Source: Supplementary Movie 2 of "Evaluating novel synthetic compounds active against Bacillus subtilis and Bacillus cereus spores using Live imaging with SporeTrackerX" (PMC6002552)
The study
The authors screen a library of synthetic compounds on spores of Bacillus subtilis and Bacillus cereus, then use single-cell live imaging to examine what five selected compounds, C1 to C5, do to individual spores.

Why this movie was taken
It shows B. subtilis strain 168 spores with a sub-inhibitory concentration of C1, a pyrazolo-carbazole (5 µg/ml in the paper's table); a separate movie shows untreated spores. Spores were heat activated (70 °C, 30 min) and placed on tryptic soy medium with 1% agarose and germinants (asparagine, glucose, fructose, KCl), with C1 in the medium, at 37 °C. Single panel, phase contrast, 100x oil objective, no fluorescent marker: dormant spores look bright, germinated spores and vegetative cells look dark. One frame per minute; printed clock 0 to 270 min. Sample preparation took a further 8.5 min, apparently before the printed zero. Scale bar 5 µm.

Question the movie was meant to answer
What happens to individual spores over 4.5 h in the presence of C1, when does it happen, and how much do they differ from one another?

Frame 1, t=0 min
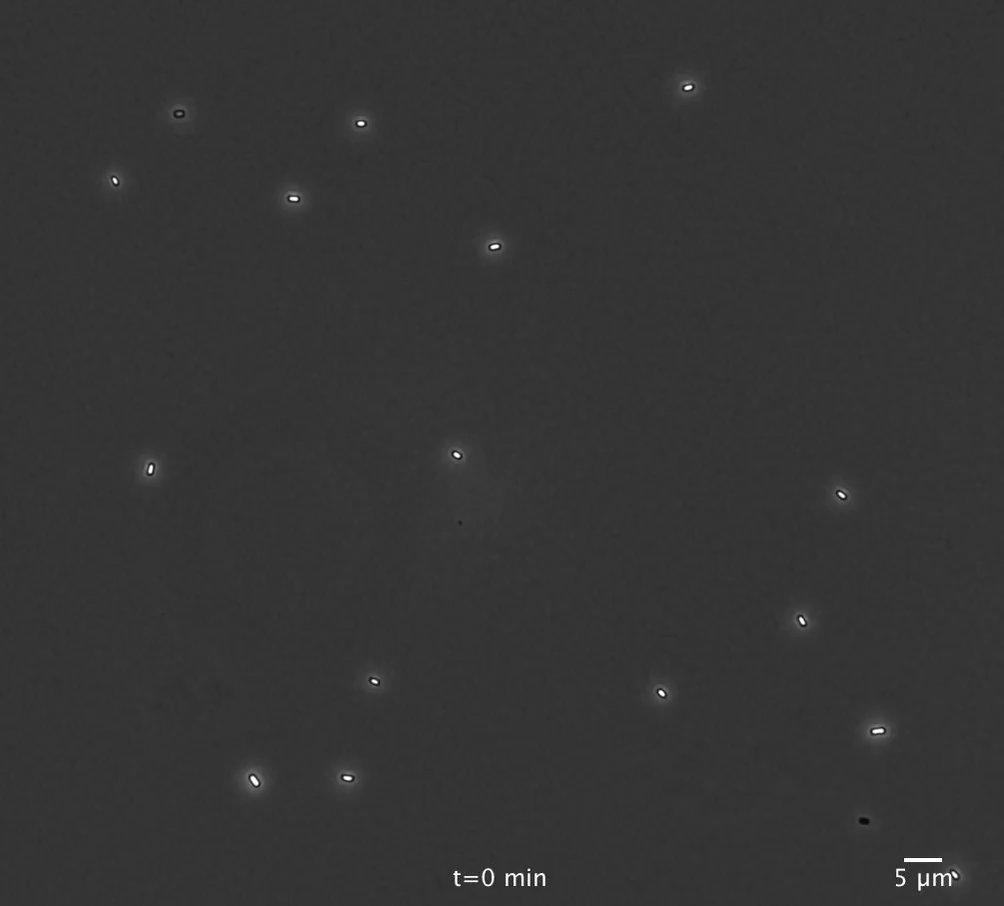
Each body here is a B. subtilis spore, a dormant cell whose core is kept dehydrated and packed with calcium-dipicolinic acid (CaDPA), wrapped in inner membrane, peptidoglycan cortex and protein coats. The dry, dense core refracts strongly, so phase contrast reports its hydration. In work on untreated spores, asparagine, glucose, fructose and K⁺ act together through the GerB and GerK receptors in the inner membrane, while the amino acids in tryptic soy can also engage GerA. CaDPA then leaves through SpoVA channels, CwlJ and SleB degrade the cortex, and the core takes up water and turns phase dark. Outgrowth follows: metabolism and macromolecule synthesis resume, and the cell sheds its coat, elongates and divides. C1 could act at any of these steps, and following single spores should separate a block in germination from one in outgrowth or division.

At the printed zero, about 15 of 17 spores are still phase bright, so their cores remain dry despite heat activation and probably some minutes of germinant exposure during preparation. One near the upper left is dim, perhaps caught partway through CaDPA release and rehydration. One near the scale bar is already dark, so it germinated earlier or was never properly dormant. No cell has elongated, and a single frame cannot yet reveal any effect of C1.

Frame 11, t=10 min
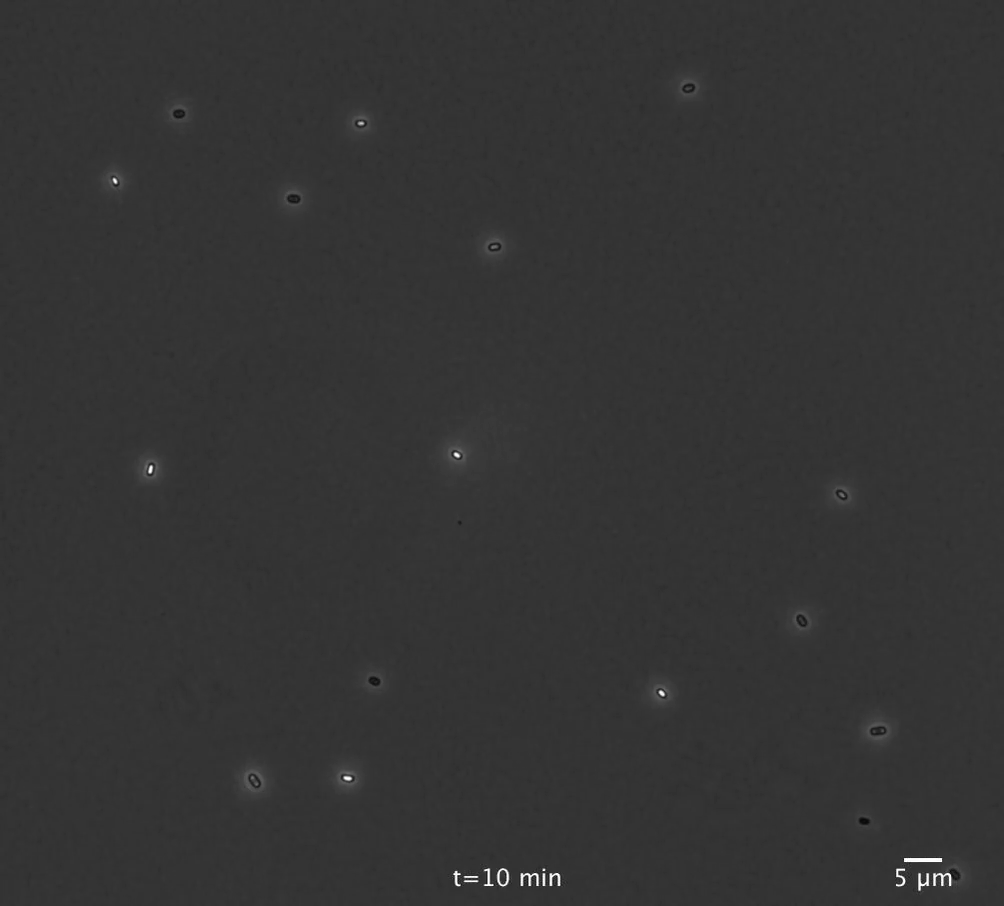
The spores are germinating in the presence of C1, so this dose does not block germinant sensing, CaDPA release or core rehydration in most of them. Of the 15 phase-bright spores, nine have lost their bright cores by 10 min, and the dim one was dark by 2 min, which supports the earlier reading that it was caught partway through.

Each spore stays bright, then drops within about 1–2 min, but the drops are staggered: the first near 3 min, others between 5 and 8, and several between 8 and 10. The spores thus differ mainly in the lag before commitment, which other work links to differing germinant-receptor levels. The fast fall probably reports CaDPA leaving through SpoVA channels. Recently dropped spores are still grey-centred, while earlier ones are darker, consistent with slower cortex hydrolysis and further water uptake.

Six spores remain bright, one perhaps beginning to dim. None has elongated, so outgrowth is untested, and any slowing by C1 needs the untreated movie.

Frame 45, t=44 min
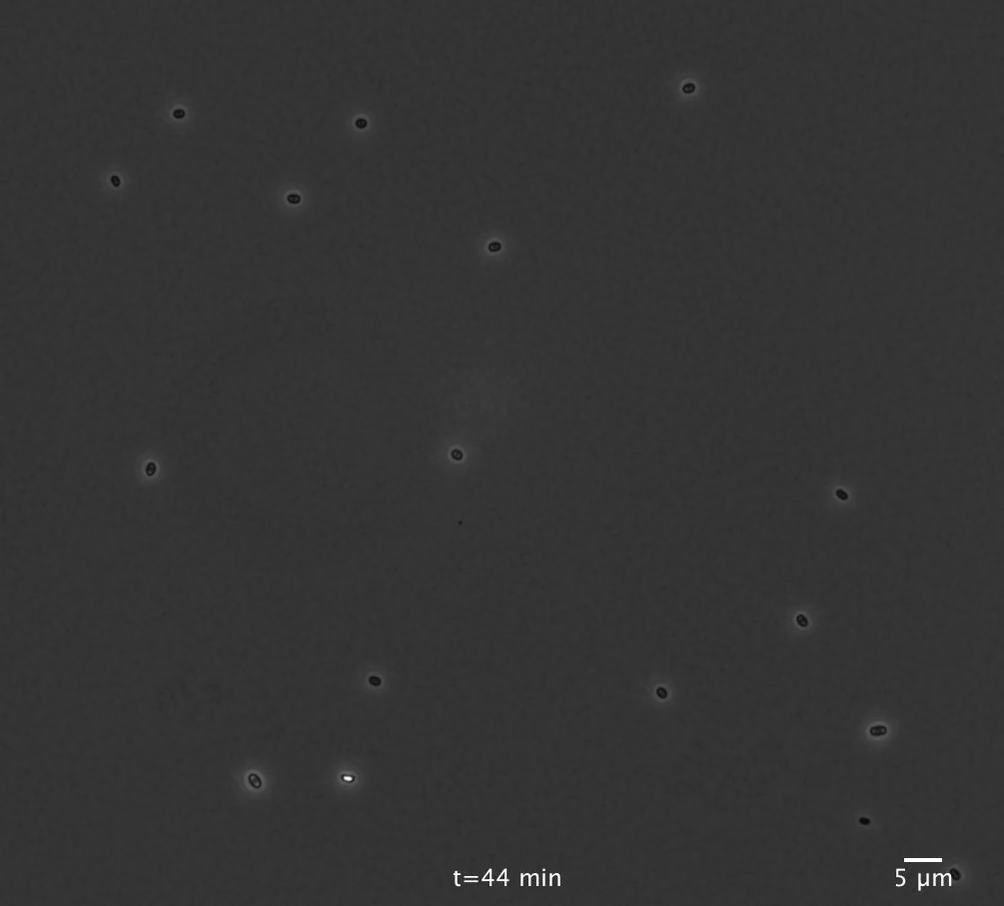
Germination is nearly complete. Of the six spores still bright at 10 min, four had lost their bright cores by 16 min and a fifth between 16 and 21 min, so 14 of the 15 initially bright spores have now committed. Most lags therefore fall within about 20 min of the printed zero. The exception, low in the field, stays fully bright to 44 min with no sign of dimming. It may be a superdormant spore. Studies disagree on the cause: one found less GerD and less of some receptor subunits in such spores but normal amounts of others, whereas earlier work reported fewer receptors overall (PMC3994143). A C1 effect on this one cell cannot be excluded.

From 21 to 44 min the germinated spores change little. Several look darker and slightly plumper than at 10 min, consistent with the core expanding as the cortex is degraded, while a few stay grey-centred, suggesting uneven hydration or focus. None has elongated or visibly shed its coat. They are probably in the ripening period, when metabolism and protein synthesis resume before outgrowth. Untreated spores in the companion movie are also still compact at this time, so the pause does not show a C1 block.

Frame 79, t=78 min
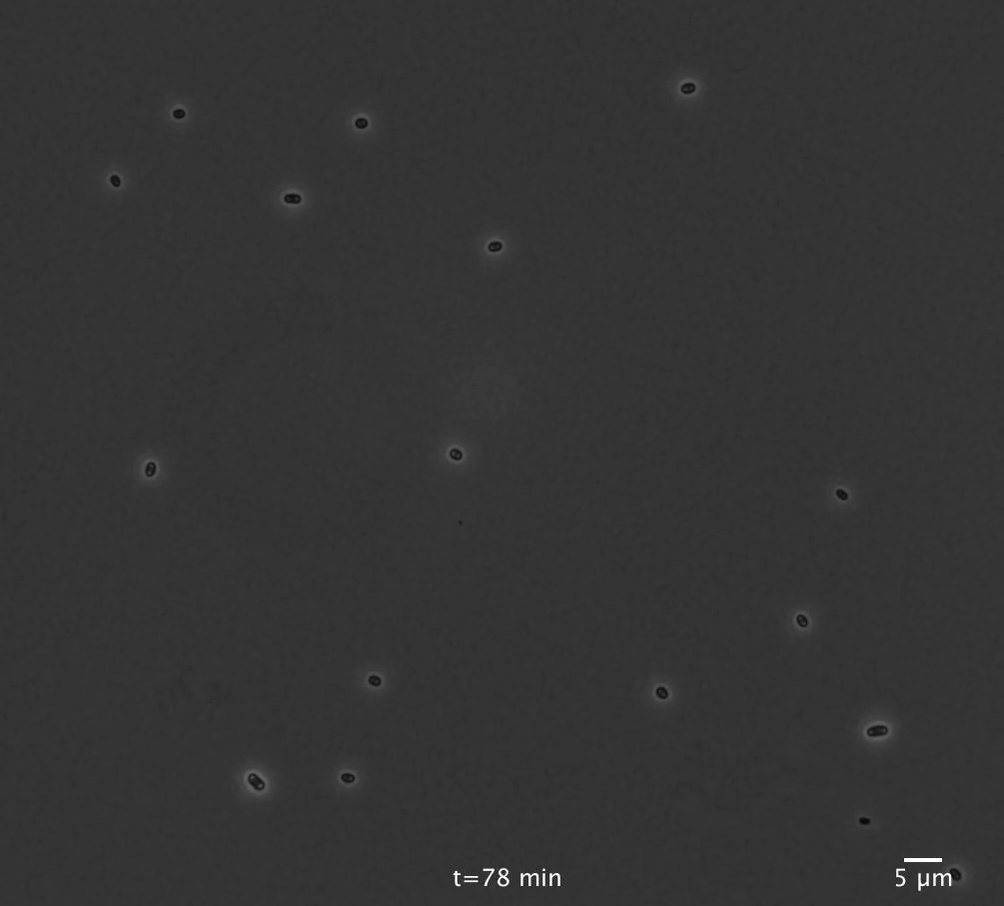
The last dormant spore has now committed, and outgrowth is beginning in a minority of cells. The spore low in the field was fully bright at 50 min, mostly dimmed by 55 and dark by 61. Once triggered, it lost its bright core within minutes, much like the others despite its long lag. It was therefore a very slow germinator rather than a stably superdormant spore, as I suggested at 44 min, and all 15 initially bright spores have germinated with C1 present.

Three germinated cells lengthen gradually: its neighbour to the left, one in the upper left group and one at lower right. Each gains only about 20–25% in 34 min; the first goes from an oval of about 2.1 µm to a short rod of 2.5 µm, probably stretching its coat as wall synthesis resumes. The two longest of them were also unusually large as dormant spores. C1 thus permits early outgrowth in some cells.

Most others remain compact, including the spore dark from the start, which may be inviable. Their delay could be ordinary variation in ripening or slowing by C1.

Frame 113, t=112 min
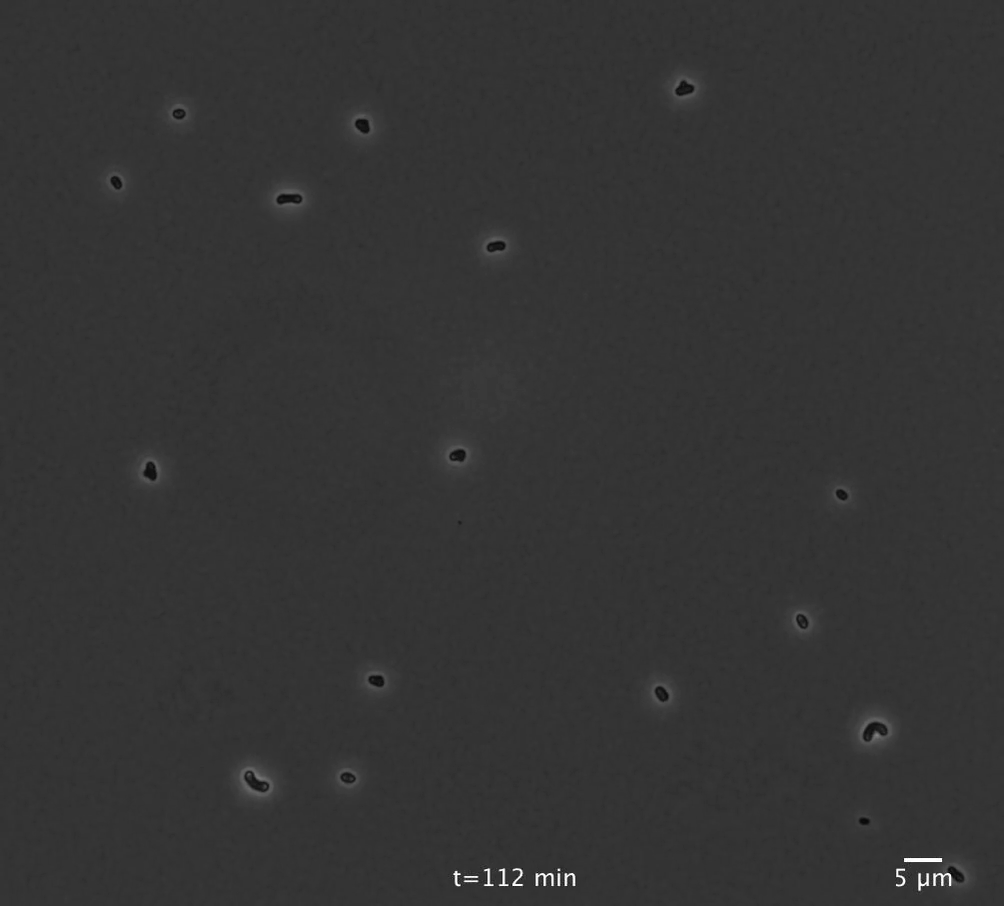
Outgrowth is spreading through the population, and several cells now break out of their coats. The three early rods keep lengthening, from about 2.3–2.6 µm to 3.4–3.7 µm along the cell. Two of them bend progressively, most strongly the lower-right one, probably because attached coat holds one side while the wall expands elsewhere.

A second wave follows. The top-right cell grows a side lobe from about 97 min, and the mid-left cell and one in the upper left group become lopsided by 104–106. The central cell and one below it follow by 112. Each bulge appears within about 2 min, after tens of minutes of slow swelling. A sudden opening of the coat at one weak site fits this better than gradual growth of a misshapen wall. In other live imaging, a jump in cell area usually marks this burst or loss of the coat (PMC3607599).

About six cells remain compact, including the last germinator. Since others that germinated early also lag, germination time alone does not set outgrowth time. No division or lysis is visible. In the untreated movie all twelve germinated spores are already elongating at this time, to about 3–11 µm, so C1 probably delays outgrowth, although only one field of each is compared.

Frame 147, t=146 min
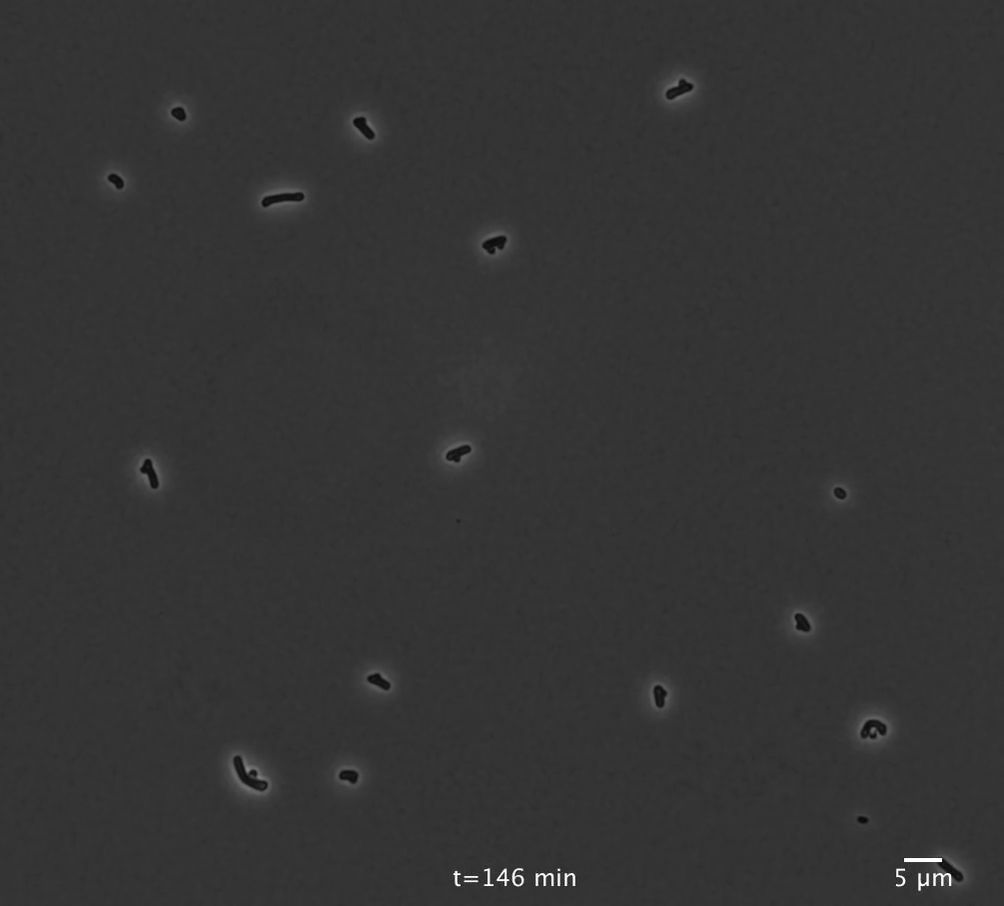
Nearly all the germinated spores have now entered outgrowth with C1 present, so this dose delays it at most. The compact cells follow the earlier pattern: one right of centre turns lopsided by about 123 min, the last germinator by about 135, and three others by 140–146. Only the small body that was dark from the start and one cell at right remain compact.

The second-wave cells become short rods, each extending from one end while a lobe remains at the other end or side, probably the opened coat. Small dark knobs appear inside the curves of the bent lower-left and lower-right cells by 118–123 min. They enlarge little as the lower-left cell's arms lengthen, favouring retained coat over a growing wall bulge, though disturbed wall growth remains possible.

The straight upper-left rod lengthens from about 3.5 to 5.5 µm in 34 min, while the lower-right cell stays tightly arched. No division or lysis is visible.

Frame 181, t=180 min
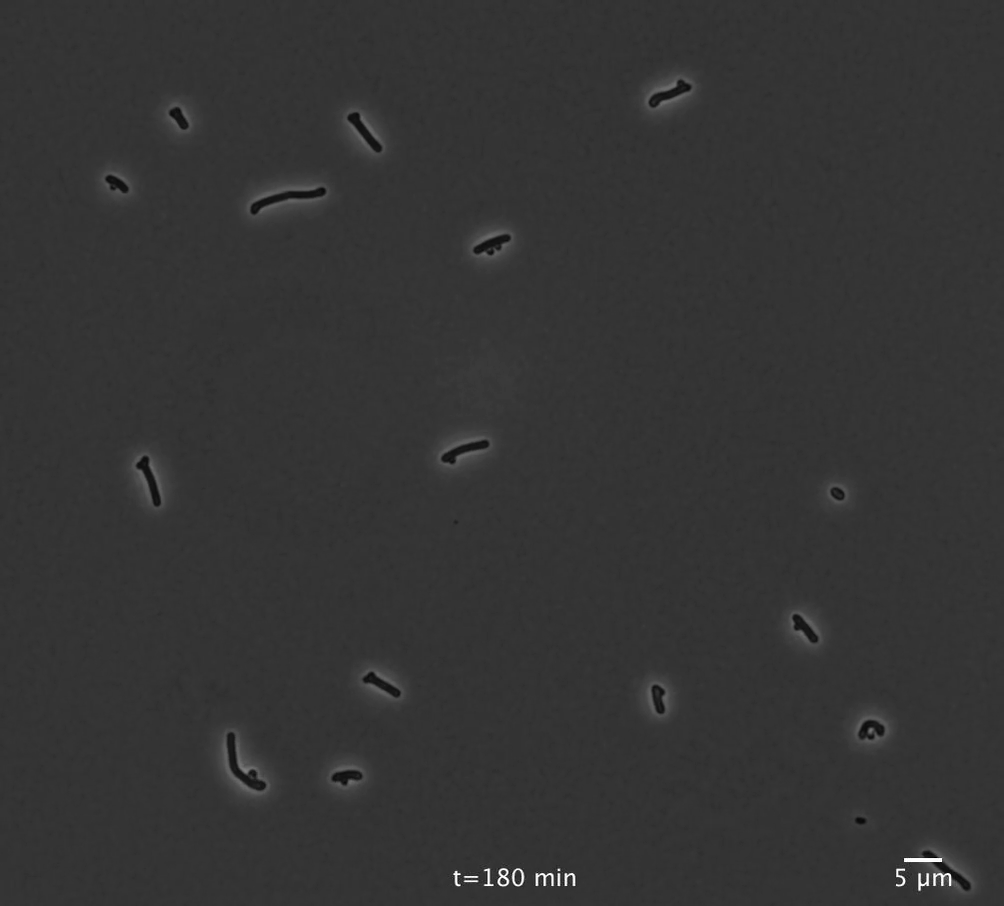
Most cells have moved from escaping the coat to sustained rod elongation, so wall synthesis keeps working with C1 present. The straight upper-left rod lengthens from about 5.5 to 10 µm in 34 min, a doubling time near 40 min and faster than over the previous interval. Several second-wave cells go from roughly 3.5–4 to 6–7 µm. Their lobes hardly grow as the rods extend away from them, and the cell above the central one straightens while keeping two small knobs, which strengthens the case for retained coat. In other work *B. subtilis* inserts wall along the cylinder, so the free end probably advances because the other is anchored.

The early-starting, arched lower-right cell barely grows, so early outgrowth does not ensure success. Coat may trap it, or C1 may have stalled it. The small dark body is unchanged. The compact cell at right has not opened, but its area grows by about a quarter, so it is alive and swelling inside its coat rather than arrested.

No cell visibly separates or lyses; septa inside the longest rods could be invisible in phase contrast.

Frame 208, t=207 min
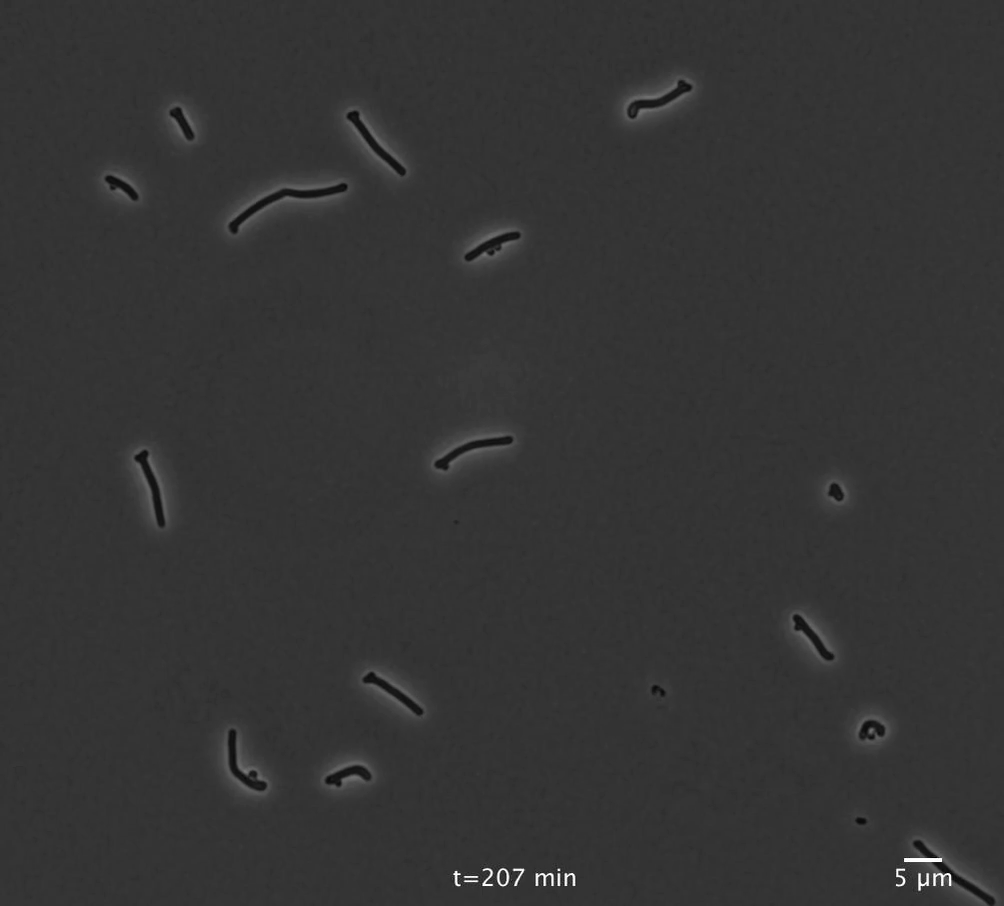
The population is splitting into cells that grow, stall or die. Most rods keep elongating with C1 present: the long upper-left rod goes from about 10 to 16 µm, a doubling time near 40 min, so its growth is not slowing. Its shallow mid-length bend sharpens into a kink, which suggests a septum joining two daughters in a chain, though no separation is visible.

The short rod at lower right of centre lyses. It hardly lengthens from 180 min, pales at 202, and by 203 only a small curved remnant, probably coat, marks its place while its neighbours stay in focus. Loss of dense cytoplasm within a minute points to wall failure. C1 or a faulty outgrowth could be responsible.

The bent lower-left cell has stopped lengthening, joining the arched lower-right cell, so two of the early starters have stalled. Conversely, the compact cell at right swells until 200 min and breaks out on one side by 202, a very late but abrupt coat opening. It was growing slowly while still confined, so its delay is not a complete block. My earlier view that C1 delays outgrowth at most now looks too strong.

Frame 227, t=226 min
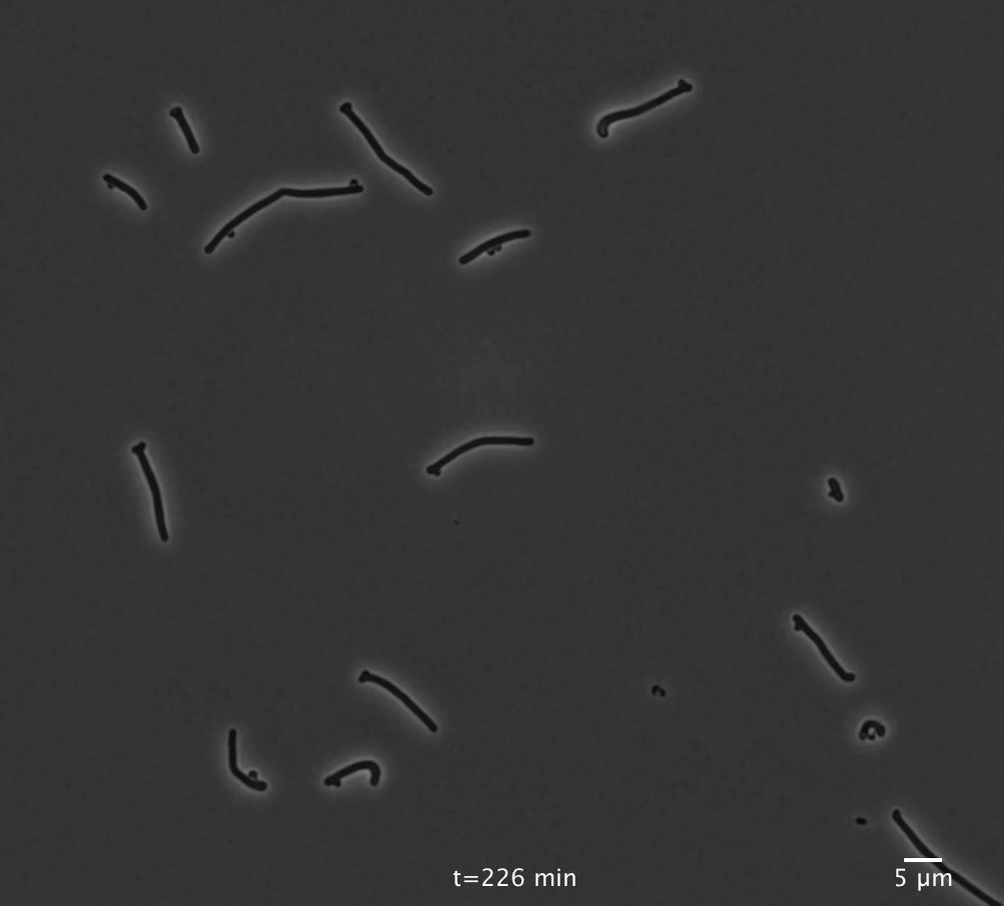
Most surviving cells grow quickly with C1 present, and the longest is escaping its coat. The long upper-left rod goes from about 16 to 23 µm in 19 min, again doubling in about 40 min. From about 216 min its left tip pushes past a terminal knob that stays almost fixed while the cell slides by. By 223 a second knob swings out beside the opposite tip. Cells leaving knobs behind strongly favours two pieces of split coat over wall bulges.

The neighbouring rod lengthens from about 10 to 16 µm and kinks near its middle from 213–216, as the longest did earlier. Septa linking daughters in chains are likely, but none is visible and no daughters separate, so impaired division remains possible.

The bent lower-left and arched lower-right cells stay stalled. Their neighbour with a hooked free end keeps growing, so curvature alone does not stop elongation. The late cell at right extends only slightly. No further lysis is visible.

